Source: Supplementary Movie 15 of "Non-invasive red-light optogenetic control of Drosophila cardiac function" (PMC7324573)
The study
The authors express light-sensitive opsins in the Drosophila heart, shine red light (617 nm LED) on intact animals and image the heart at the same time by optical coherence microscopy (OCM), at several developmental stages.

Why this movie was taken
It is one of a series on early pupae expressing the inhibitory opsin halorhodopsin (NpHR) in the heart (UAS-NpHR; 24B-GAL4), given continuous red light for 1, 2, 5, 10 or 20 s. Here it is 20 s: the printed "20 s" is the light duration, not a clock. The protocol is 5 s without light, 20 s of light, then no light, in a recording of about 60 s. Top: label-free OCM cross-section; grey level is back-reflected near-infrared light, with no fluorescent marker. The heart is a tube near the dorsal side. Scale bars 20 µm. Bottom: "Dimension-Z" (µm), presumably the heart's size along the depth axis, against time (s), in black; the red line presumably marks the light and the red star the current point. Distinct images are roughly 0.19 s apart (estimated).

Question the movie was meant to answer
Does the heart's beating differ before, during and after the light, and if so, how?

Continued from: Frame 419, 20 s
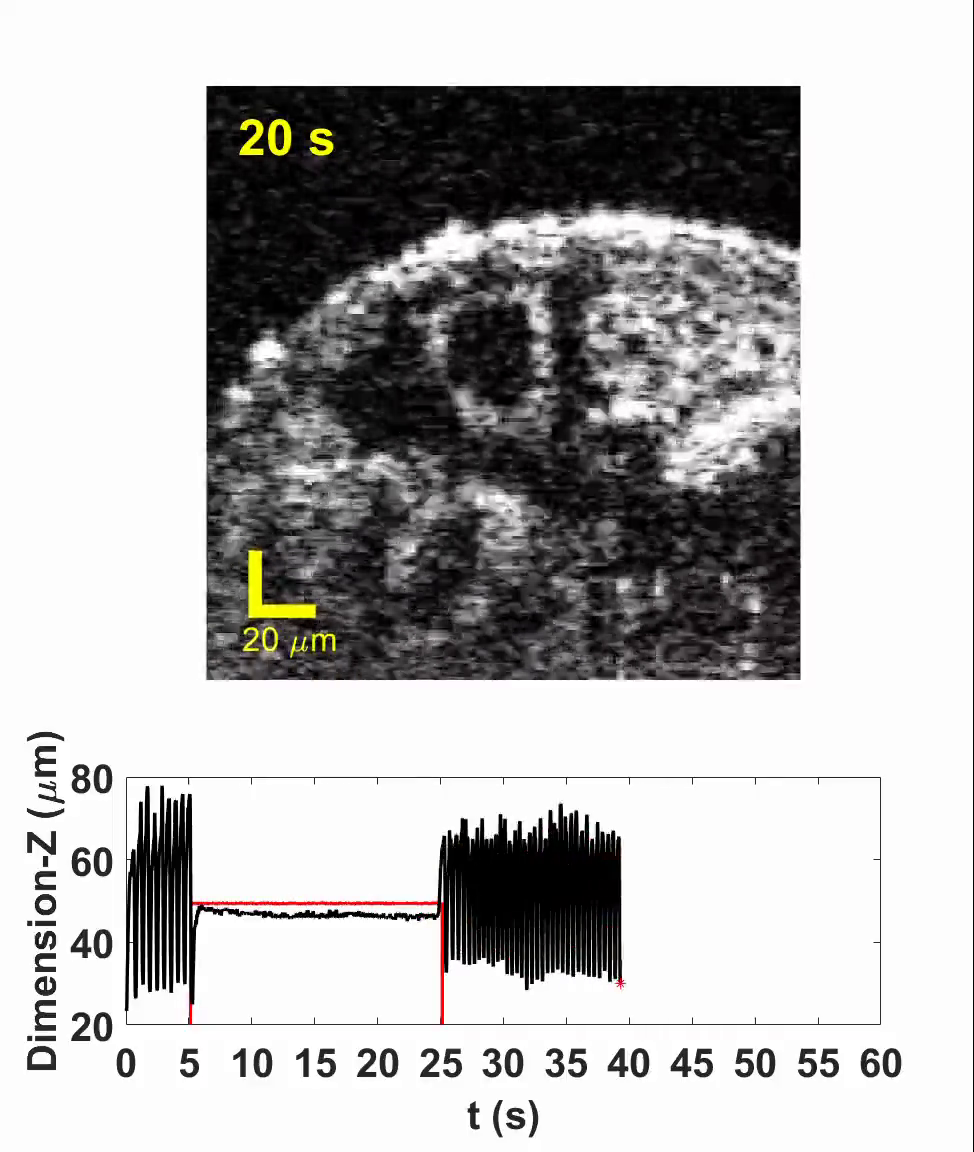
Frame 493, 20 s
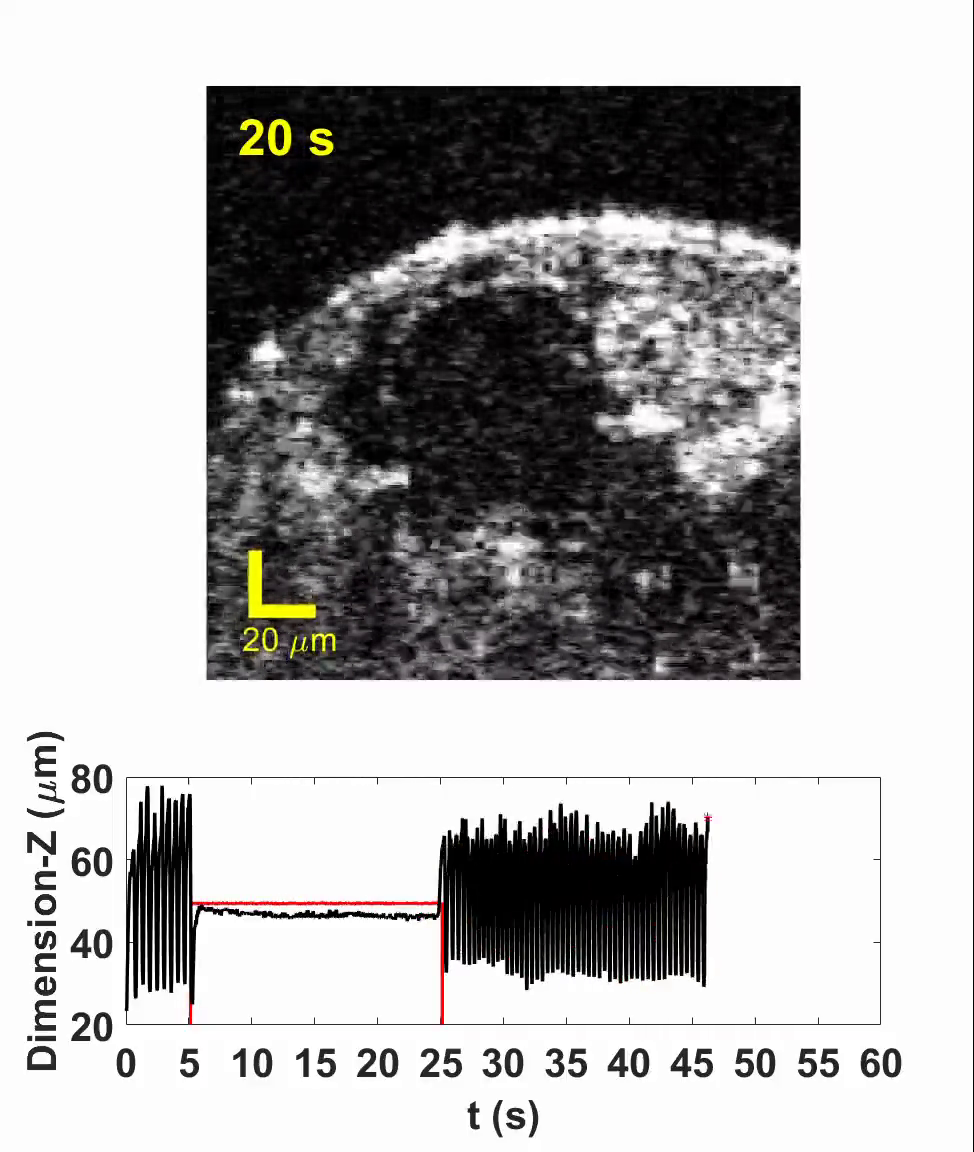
The heart keeps beating without a pause to about 21 s after the light, now longer than the arrest itself. Its contraction depth has levelled off, but its rate is still coming down, from about 2.3 to 2.2 beats per second. Contractions reach a steady 30–32 µm, with one of the latest near 29, so the cardiomyocytes hold the systolic depth they regained around 32 s and come close to the pre-light depth. The slow return of rate towards the pre-light 1.8 points to a process lasting tens of seconds after NpHR pumping stops, perhaps chloride clearance or recovery of other ion gradients and calcium handling, though spontaneous drift in rate could contribute.

Filling instead waxes and wanes: peaks fall to about 60 µm near 41 s, climb to 73–74 µm, then slip back to about 67–70. Because contraction depth stays flat, varying hemolymph return is a likely cause; a slight shift of the imaged section is an alternative.

The heart is now in diastole at about 70 µm, its thinned wall against the fat body, and the tissue beneath appears pushed deeper as the tube fills.

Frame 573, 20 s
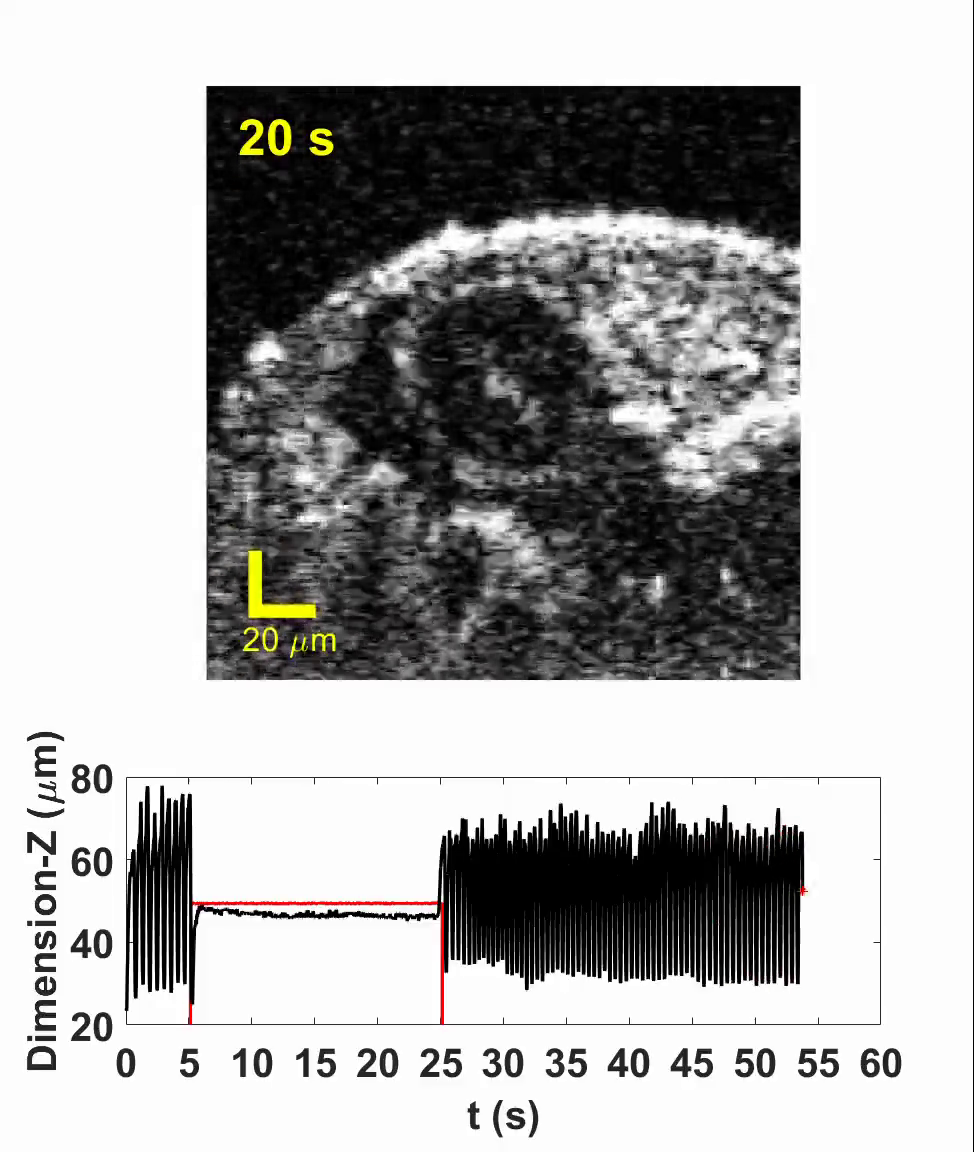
The heart keeps beating to almost 29 s after the light with no pause, now steady at about 2.15 beats per second. It has slowed a long way from its peak near 2.7 just after the light, but remains above the 1.8 measured before it. Contractions still reach about 30 µm on nearly every stroke, while most filling peaks stay near 65–69 µm, with isolated ones at about 72–73. Systole is therefore close to its pre-light depth, but filling still usually stops short of 71–78 µm. A fast overshoot that fades over tens of seconds is what slow clearance of chloride, or restoration of other ions disturbed by pumping, would produce. The remaining excess is small and may include spontaneous variation, since the baseline lasted only 5 s.

The tube is now partway through contraction at about 52 µm, just after a peak near 66: its wall gathers into a distinct ring and body-cavity space reopens alongside. Reflective material appears inside the usually dark lumen, perhaps hemocytes or tissue particles carried in hemolymph, or an infolding of the wall or valve; one section cannot tell.

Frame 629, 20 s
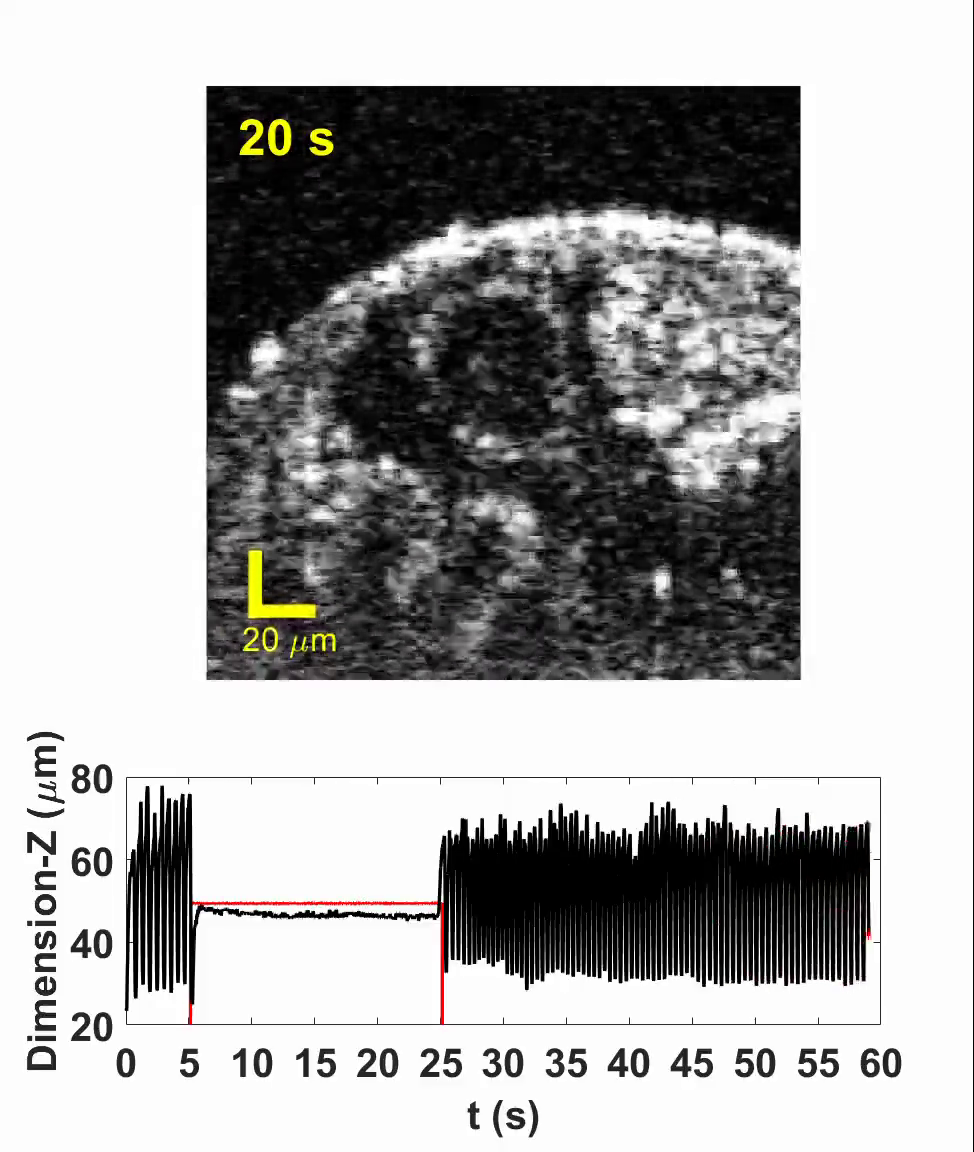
The heart keeps its sustained post-light beating to about 34 s after NpHR pumping ended, with no pause or second arrest. Its rate is now about 2.1 beats per second, most of the way back from the overshoot near 2.7 towards the pre-light 1.8. Contractions still reach about 30–31 µm and most filling peaks lie near 65–69 µm, so systolic depth has nearly recovered while diastolic filling remains below the pre-light 71–78 µm. Overall, light reversibly silenced the cardiomyocytes, and the heart resumed with a rapid rhythm that slowly relaxed. The return is not complete within this recording, and without an unlit control a small lasting change cannot be separated from spontaneous drift.

The tube is now contracting through about 42 µm after a peak near 69, and body-cavity space again opens between its ring-like wall and the fat body. The distinct reflective material seen in the lumen last time was gone by the next image and does not recur at comparable stages of later beats, while small isolated echoes come and go in other frames. That favours passing hemocytes or particles, or speckle, over a valve or wall fold that recurs with each contraction.

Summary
The early pupal heart is a muscular tube that circulates hemolymph by contracting and refilling. Before the light (0–5 s) it beat about 1.8 times per second, with Dimension-Z swinging from about 28 to 71–78 µm. In red light NpHR should pump chloride into the cardiomyocytes and hold them below firing threshold. After a contraction at light onset, the heart reopened to about 48 µm within a second, sank to 46–47 µm, and stayed still until about 25 s. The fat body sank away from it meanwhile, by roughly 14 µm. At light-off the tube widened to about 66 µm, then contracted and kept beating. The rhythm overshot to about 2.7 beats per second around 27–31 s, then slowed to about 2.4 at 35 s, 2.15 by 46 s and 2.1 at the end. Contractions first reached 33–36 µm, deepened to about 32 µm between 30 and 32 s and later stayed near 30–31. Filling usually stopped at 65–70 µm. The fat body was mostly back within a second of light-off and fully by about 28 s.

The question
Yes, beating differs in all three periods. The heart beats regularly before the light, stops for essentially all 20 s, and restarts within a fraction of a second of light-off. Afterwards it beats about 50% faster than before, with smaller strokes, and the rate declines over the next 30 s without quite reaching baseline. The frame at about 13 s shows the open, motionless tube; the trace after 25 s shows the crowded beats spreading out. Companion recordings of what looks like the same pupa, with 1–10 s of light, show the same arrest and restart, and their overshoot is smaller: rates peak near 2.1–2.4 and settle near 2.0. None is an unlit or opsin-free control, so this movie alone cannot prove that NpHR, rather than light or heating, caused the effects. In larvae, hearts of parental opsin lines without the driver did not respond to light (PMC6789470).

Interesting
First, the arrested heart is relaxed to an intermediate, flattened shape. At similar depth its lumen covers about 4,000 µm², against roughly 3,100–3,600 µm² in the beating heart. In companion recordings where light caught the heart full, near 77–80 µm, it shrank to about 53 µm without beating. So 46–53 µm is probably a passive resting size, and full filling needs active pumping elsewhere. Confidence is moderate, since the wall is faint in places; removing extracellular calcium would test for residual tone.

Second, the fat body withdraws during arrest and returns with beating, here and in the 5 and 10 s recordings. Hemolymph may pool in the body cavity when pumping stops. I am confident of the timing, not the cause; tracer particles in hemolymph, or body-wall muscle made opsin-free with a heart-only driver, would separate flow from body movement.

Third, the heart restarts by filling and then overshoots its rate. I am confident of both. A segment elsewhere may contract first, and chloride loaded during pumping could depolarize the cells and speed pacing until it is cleared; halorhodopsin also moves potassium in other cells (PMC10400552). Confidence in the cause is low; longitudinal imaging with calcium and chloride sensors, plus longer baselines, would test this.

